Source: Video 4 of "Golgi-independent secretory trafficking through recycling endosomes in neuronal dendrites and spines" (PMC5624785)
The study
The authors hold newly made synaptic proteins in the endoplasmic reticulum (ER) of cultured rat cortical neurons, release them with a drug (DDS), and follow which organelles they pass through on the way to the cell surface.

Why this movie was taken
It is a zoomed section of dendrite from a photobleaching assay in a live neuron, 150 min after ER release. The neuron expresses GFP-Rab11 (green), a marker of recycling endosomes, and 3xFM-mCh-GluA1 (red), the releasable AMPA-type glutamate receptor subunit tagged with mCherry. A stretch of dendrite is imaged before and after both signals are bleached with a laser, so that any labelled vesicles moving in from unbleached regions can be seen against a darker background. Three panels: green channel left, red channel middle, merge right. Single-plane imaging at 4 Hz; the printed clock runs from 0 to 47 sec. Scale bar 2 µm.

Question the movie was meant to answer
After bleaching, what moving structures appear in each channel, and do the Rab11 and GluA1 signals travel together or separately?

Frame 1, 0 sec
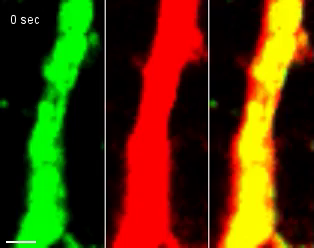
This dendrite is a trafficking route for newly made AMPA receptors. GluA1 had been held in the ER by its releasable tag; DDS dissolved that retention 150 minutes ago, so receptors should now be spread among residual ER, Golgi-related carriers, endosomes and plasma membrane. Rab11, a small GTPase, cycles between cytosol and the membrane of recycling endosomes, where its GTP-bound form recruits effectors, including motor adaptors and tethering factors, that return cargo to the surface. In other work, blocking Rab11 prevents synaptic delivery of AMPA receptors during plasticity (PMC6193507); whether new receptors also use its endosomes on their first trip out is the question here.

The dendrite appears still unbleached, with both proteins abundant along the whole shaft. GFP-Rab11 is dense but mottled, and some signal reaches short side protrusions. Its dimmer patches could be organelles that exclude it or places with few Rab11 membranes; one moment cannot tell them apart. GluA1 fills a slightly wider profile and also enters protrusions, as expected if part of it lies at or near the surface membrane.

Their overlap cannot yet show shared vesicles: the display is saturated, and the cytosolic and membrane pools together hide individual carriers. Bleaching should remove this resident signal, so that labelled carriers entering from unbleached dendrite stand out.

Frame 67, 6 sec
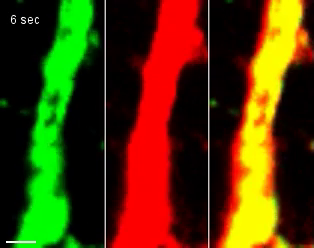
The dendrite's Rab11 endosomes are already in constant motion, and the stretch is still unbleached. Gaps in the GFP-Rab11 signal open, change shape and close within a second or two: one spans nearly the full width of the shaft between 3 and 4 sec, is refilled by about 5 sec, and smaller gaps occupy that region by 6 sec. The small Rab11 spots outside the shaft hold their positions, so stage drift does not explain this. Such turnover fits crowded vesicles and tubules shuttling along microtubules, probably driven by kinesin and dynein, although no single carrier can be followed here. The deepest gaps keep returning to the narrowest part of the shaft, where fewer membranes would fit side by side.

Mitochondria seldom rearrange this fast, so most gaps are probably spaces briefly empty of Rab11 membranes. Freely diffusing GFP-Rab11 would even out almost at once, so much of the visible patterning must be membrane-bound.

GluA1 looks unchanged, but its saturated signal would hide moving carriers, so this does not show that the receptor is still or travelling separately.

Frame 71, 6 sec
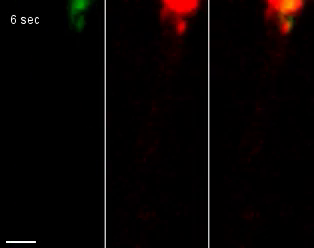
The laser has bleached the resident fluorophores, not removed the proteins: Rab11 and GluA1 are presumably still in the shaft but no longer visible. GFP-Rab11 is lost almost completely, even from the small spots outside the shaft, while GluA1 leaves a trace along it. New bright carriers there should therefore have come from unbleached dendrite.

At the unbleached end, GluA1 stays bright up to a fairly abrupt edge, whereas GFP-Rab11 is dimmer and patchy. Cytosolic Rab11 probably diffused through the laser zone and was bleached too, leaving mainly membrane-bound protein; membrane-anchored GluA1 exchanges more slowly. Unequal bleaching could also contribute.

Just beyond that edge, a compact GluA1 spot lies beside a dim Rab11 structure, overlapping it partly but offset by a few tenths of a micrometre. They may be neighbouring compartments, or one endosome displaced by imperfect channel alignment or by imaging the two colours at slightly different times. Neither has visibly advanced yet, so shared travel remains untested.

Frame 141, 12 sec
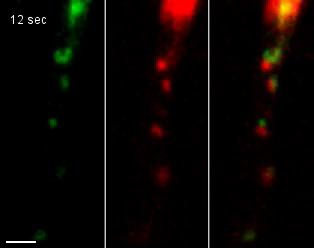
The dendrite's Rab11 endosomes are carrying GluA1 as cargo: receptor and Rab11 leave the unbleached end together and travel as pairs through the dark shaft. The first pair covers nearly 10 µm by 12 sec, about 1.5 µm/s, close to the mean speed of newly released GluA1 vesicles in other neurons (PMC10118384). A second follows at about 1.3 µm/s on average, held back by a pause of nearly a second near 11 sec. Such directed runs point to microtubule motors, kinesin or dynein; diffusion is far too slow.

Rab11 trails GluA1 along the travel direction, and the second pair's gap narrows to about 0.1 µm as it pauses, then widens as it speeds up. This favours one endosome imaged in the two channels at slightly different moments over two linked compartments. A sideways offset of about 0.2 µm remains during the pause, so the channels are probably also slightly misaligned.

Behind them, Rab11 membrane stretches into a roughly 2 µm strand at 11 sec and appears as a curved structure at 12 sec, with GluA1 spots alongside: probably a flexible tubular endosome, or several crowded together. A dim Rab11 body appears at the far end at about 12 sec, so it probably came in from the opposite side. Whether these receptors are on their first trip out or already internalised from the surface remains unresolved.

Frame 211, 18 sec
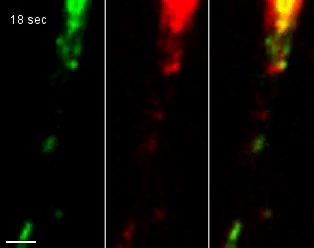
The dendrite now moves Rab11 endosomes both ways along the bleached stretch, at different speeds and with different loads. The dim Rab11 body at the far end runs toward the unbleached edge from about 12.5 sec, at roughly 2 µm/s with weak GluA1, passes the outgoing carriers and meets two that run side by side. That couple merges into one cluster by 15 sec (fused or just unresolved) and continues toward the far end at about 2 µm/s. Behind it, an elongated, Rab11-rich endosome creeps at 0.7-1 µm/s before a quicker last step, while a small carrier near the far end stays parked from about 15.5 to 18 sec. Stop-and-go travel suggests motors that engage and disengage, or tethering.

Rab11 trails GluA1 clearly in the fast cluster but nearly coincides along the shaft in the slow endosome and the parked carrier, which strengthens the timing explanation for that part of the offset.

Near the unbleached edge, a Rab11 tubule about 3 µm long pushes out with little distinct GluA1, then reorganises into a patchy network by 18 sec. Its neighbour, a compact spot carrying both proteins, advances steadily. At 17 sec a much brighter Rab11 strand appears at the far end, probably entering from that side.

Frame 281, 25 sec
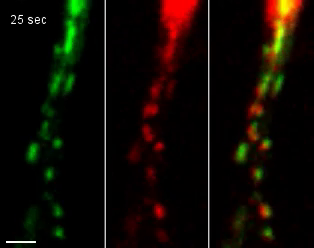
Traffic in both directions continues, and the dendrite's carriers differ sharply in cargo. The bright Rab11 strand from the far end runs steadily toward the unbleached edge at about 0.8 µm/s with only weak GluA1. The compact carrier from that edge travels the opposite way at nearly the same speed. Ahead of it, a smaller GluA1-rich carrier with little Rab11 leaves the edge region at about 2 µm/s from 19 sec and stops mid-shaft at 21 sec, where GluA1 then stays put while others go by. Another GluA1-rich endosome enters from the far end and reaches the parked carrier there by about 24 sec. Dendritic microtubules have mixed polarity in other work (PMC5746200), so kinesin and dynein could each drive either direction.

From about 23 sec, the unbleached end sends a surge of Rab11 strands and carriers into the shaft, nearly all with GluA1. By 25 sec they form a loose train, probably by parting or fragmenting from elongated endosomes, though individual scissions are not resolved.

The sideways offset of about 0.2 µm is the same in parked and oppositely moving carriers, as misalignment predicts, whereas in the inbound strand GluA1 tends to lie slightly ahead of Rab11, as it does in outbound runs. Alignment and timing thus both contribute.

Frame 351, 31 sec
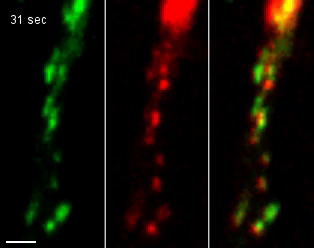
Opposing Rab11 endosomes pass one another in the same narrow dendrite while keeping distinct cargo loads. The Rab11-rich, GluA1-poor strand from the far end meets outgoing carriers at 26 sec. It crowds with them, then most likely re-emerges and reaches the zone near the unbleached edge by 31 sec. Its identity is uncertain in the crowds, but its steady advance of about 0.9 µm/s matches its earlier speed. This argues for parallel microtubule tracks rather than wholesale mixing by fusion.

Outgoing carriers start at up to 2-2.5 µm/s, then slow as they gather toward the far end. One that is Rab11-rich but poor in GluA1 brakes to a standstill there by 31 sec. The GluA1-rich endosome that came in from the far end moves on about 2 µm, then parks from 26 to 31 sec with little Rab11 while outgoing carriers pass it; GluA1 also stays at the mid-shaft stopping place. Both may be tethered or between motor runs.

At 30 sec a strongly GluA1-rich carrier sets off from the unbleached edge and speeds up to nearly 2 µm/s. Rab11 and GluA1 usually travel together, but in widely different proportions, which suggests compartments at different stages of sorting.

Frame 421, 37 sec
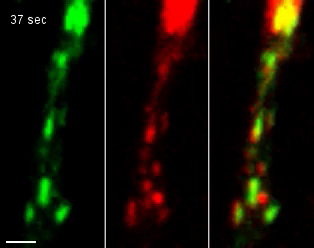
The dendrite carries one GluA1-rich compartment with hardly any Rab11 through most of the bleached stretch. This is the carrier that set off at 30 sec: it crosses open shaft at about 1.7 µm/s, so its lack of Rab11 is not hidden by neighbours, and draws alongside an outgoing Rab11-rich cluster at 33 sec. The two advance together and reach the parked GluA1-rich carrier at 35 sec, forming one bright body until after 36 sec. By 37 sec a GluA1 spot with little Rab11 emerges on the same flank, on the side opposite to the usual channel offset, so this separation is probably real. It is most likely the same compartment, perhaps with the parked receptors added; crowding, a brief contact or membrane exchange would all fit.

The inbound Rab11-rich, GluA1-poor strand completes its run into the unbleached end by 34 sec. A second dim strand follows the same direction until the outgoing cluster hides it, while one carrier with both proteins leaves past the far end and, from 35 sec, another enters there at about 1 µm/s.

From 35 sec, two new carriers holding both proteins leave the unbleached edge side by side at about 2 µm/s. The Rab11-rich endosome near the far end stays still throughout, so neighbours are moved or held independently, probably by their own motors and tethers.

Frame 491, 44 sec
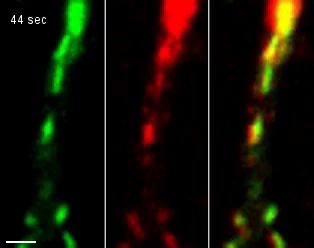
The dendrite separates a GluA1-rich carrier from its Rab11-rich neighbour. The receptor spot runs past the stationary Rab11 endosome at about 1.3 µm/s and leaves by 40 sec with hardly any Rab11, while the Rab11-rich strand follows a diverging path, at first at only 0.5-0.6 µm/s. This supports passing or brief contact over lasting fusion: the stationary endosome keeps its place, and its low GluA1 is little changed just afterwards. The receptor carrier may be a different compartment, perhaps post-Golgi or late endosomal, or a recycling endosome with little Rab11.

Of the two carriers that had set out side by side, one reaches the stationary endosome and forms a single body with it by 41 sec. That body bends into a crescent by 43 sec, and by 44 sec an elongated carrier with both proteins is leaving while an endosome stays put. Fusion with fission, or simple passing, would fit.

Another carrier rushes in until about 40 sec, then nearly stalls mid-shaft with both proteins, within about 1 µm of where a GluA1-rich carrier had parked earlier. The same local tether or obstacle could have stopped both. Behind it, Rab11 tubules from the unbleached edge extend and rearrange into tandem strands, the leading one Rab11-rich and the trailing one richer in GluA1, so the supply continues.

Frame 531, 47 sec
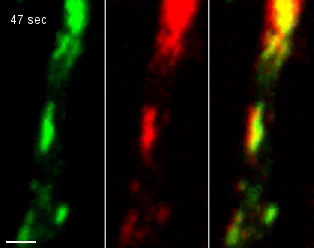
The dendrite's stalled carrier becomes a collecting point for Rab11 endosomes arriving from the unbleached end. The leading Rab11-rich strand covers the gap at roughly 2 µm/s and reaches the carrier by 45 sec. The GluA1-richer carrier behind it starts nearly as fast, slows to about 1 µm/s and joins by 47 sec. The resulting body, about 3 µm long, holds both proteins along most of its length, while its leading tip has advanced only 0.5-0.7 µm. Fusion would fit, but so would queuing behind a tether or obstacle, because no membrane boundary is resolved.

The supply from the edge thins to a patchy network. At the far end, one carrier with both proteins leaves while the Rab11-rich endosome remains parked, and another Rab11 strand appears there in the last second.

Over the movie, most mobile GluA1 travels with Rab11, in variable proportions and with a few clear exceptions. This supports recycling endosomes as major GluA1 carriers at this stage, but does not show whether the receptors reached them before or after the surface.

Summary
The dendrite moves AMPA receptors in Rab11-marked recycling endosomes, probably pulled along microtubules by kinesin and dynein and paused by tethers or motor release. Before bleaching (0-6 sec), both proteins filled the shaft, though gaps in Rab11 opened and closed within a second or two, suggesting crowded, moving membranes. At about 6 sec bleaching hid the resident proteins, so bright structures appearing later in the shaft had come from unbleached dendrite. By 12 sec paired Rab11-GluA1 carriers had run nearly 10 µm. Traffic was two-way from 12-15 sec, when a Rab11 body ran in from the far end; a brighter Rab11-rich, GluA1-poor strand then travelled from there to the unbleached edge between 17 and 34 sec, while a surge from that edge formed a train of carriers by 25 sec. Speeds ranged from parked to about 2.5 µm/s by the printed clock. A GluA1-rich, Rab11-poor carrier left the edge at 30 sec, joined other carriers at 33-37 sec, and a similar spot, most likely the same one, left the far end by 40 sec. By 47 sec arriving carriers had gathered into one elongated body mid-shaft, fused or merely queued. Which end faces the cell body is not shown.

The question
Mobile spots, short rods and elongated, tubule-like strands appear in both channels, and most moving GluA1 travels with Rab11. The movie answers this clearly for the predominant pattern: the paired runs by 12 sec, the train at 25 sec and the shared body at 47 sec show it. Matching movement is stronger evidence than overlap, since the channels are offset by about 0.2 µm sideways and, in fast carriers, a little more along the track. Cargo proportions vary. Exceptions include the Rab11-rich strand (17-34 sec), GluA1-rich carriers that parked from 21 and 26 sec, and the GluA1-rich carrier seen alone at 32 sec and the similar spot leaving by 40 sec. The answer is partial on pathway: GluA1 could have entered these endosomes before or after reaching the surface, and weak signal may escape detection.

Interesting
1. Carriers differ widely in GluA1 relative to Rab11 (20-25, 32, 38-40 sec). This could reflect sorting stages or different compartments. I am fairly sure of the variation, less of its cause, because expression and bleaching affect intensity. Test: aligned two-colour tracking with a third marker (transferrin receptor, Rab7 or a post-Golgi marker), plus surface-receptor labelling.

2. Endosomes meet and often separate with recognisable cargo ratios (26-40 sec), while others merge into one body (47 sec). Passing on separate microtubules, brief contact or fusion would fit; I am moderately sure that some simply pass. Test: photoconvert GluA1 in one carrier and follow transfer with super-resolution imaging.

3. Some carriers park while neighbours run. One Rab11-rich endosome brakes near the far end and stays put from about 31 to 47 sec, and a mid-shaft zone stops a GluA1-rich carrier at 21 sec and another carrier from about 40 sec. Local sites, perhaps near synapses, may hold them; in other neurons, actin polymerising in the shaft after plasticity stimuli confines GluA1 vesicles, and inhibiting myosin V and VI did not change their motion there (PMC11326776). The pauses are clear; their purpose is a guess. Test: label synapses, microtubules and actin, then disrupt actin.

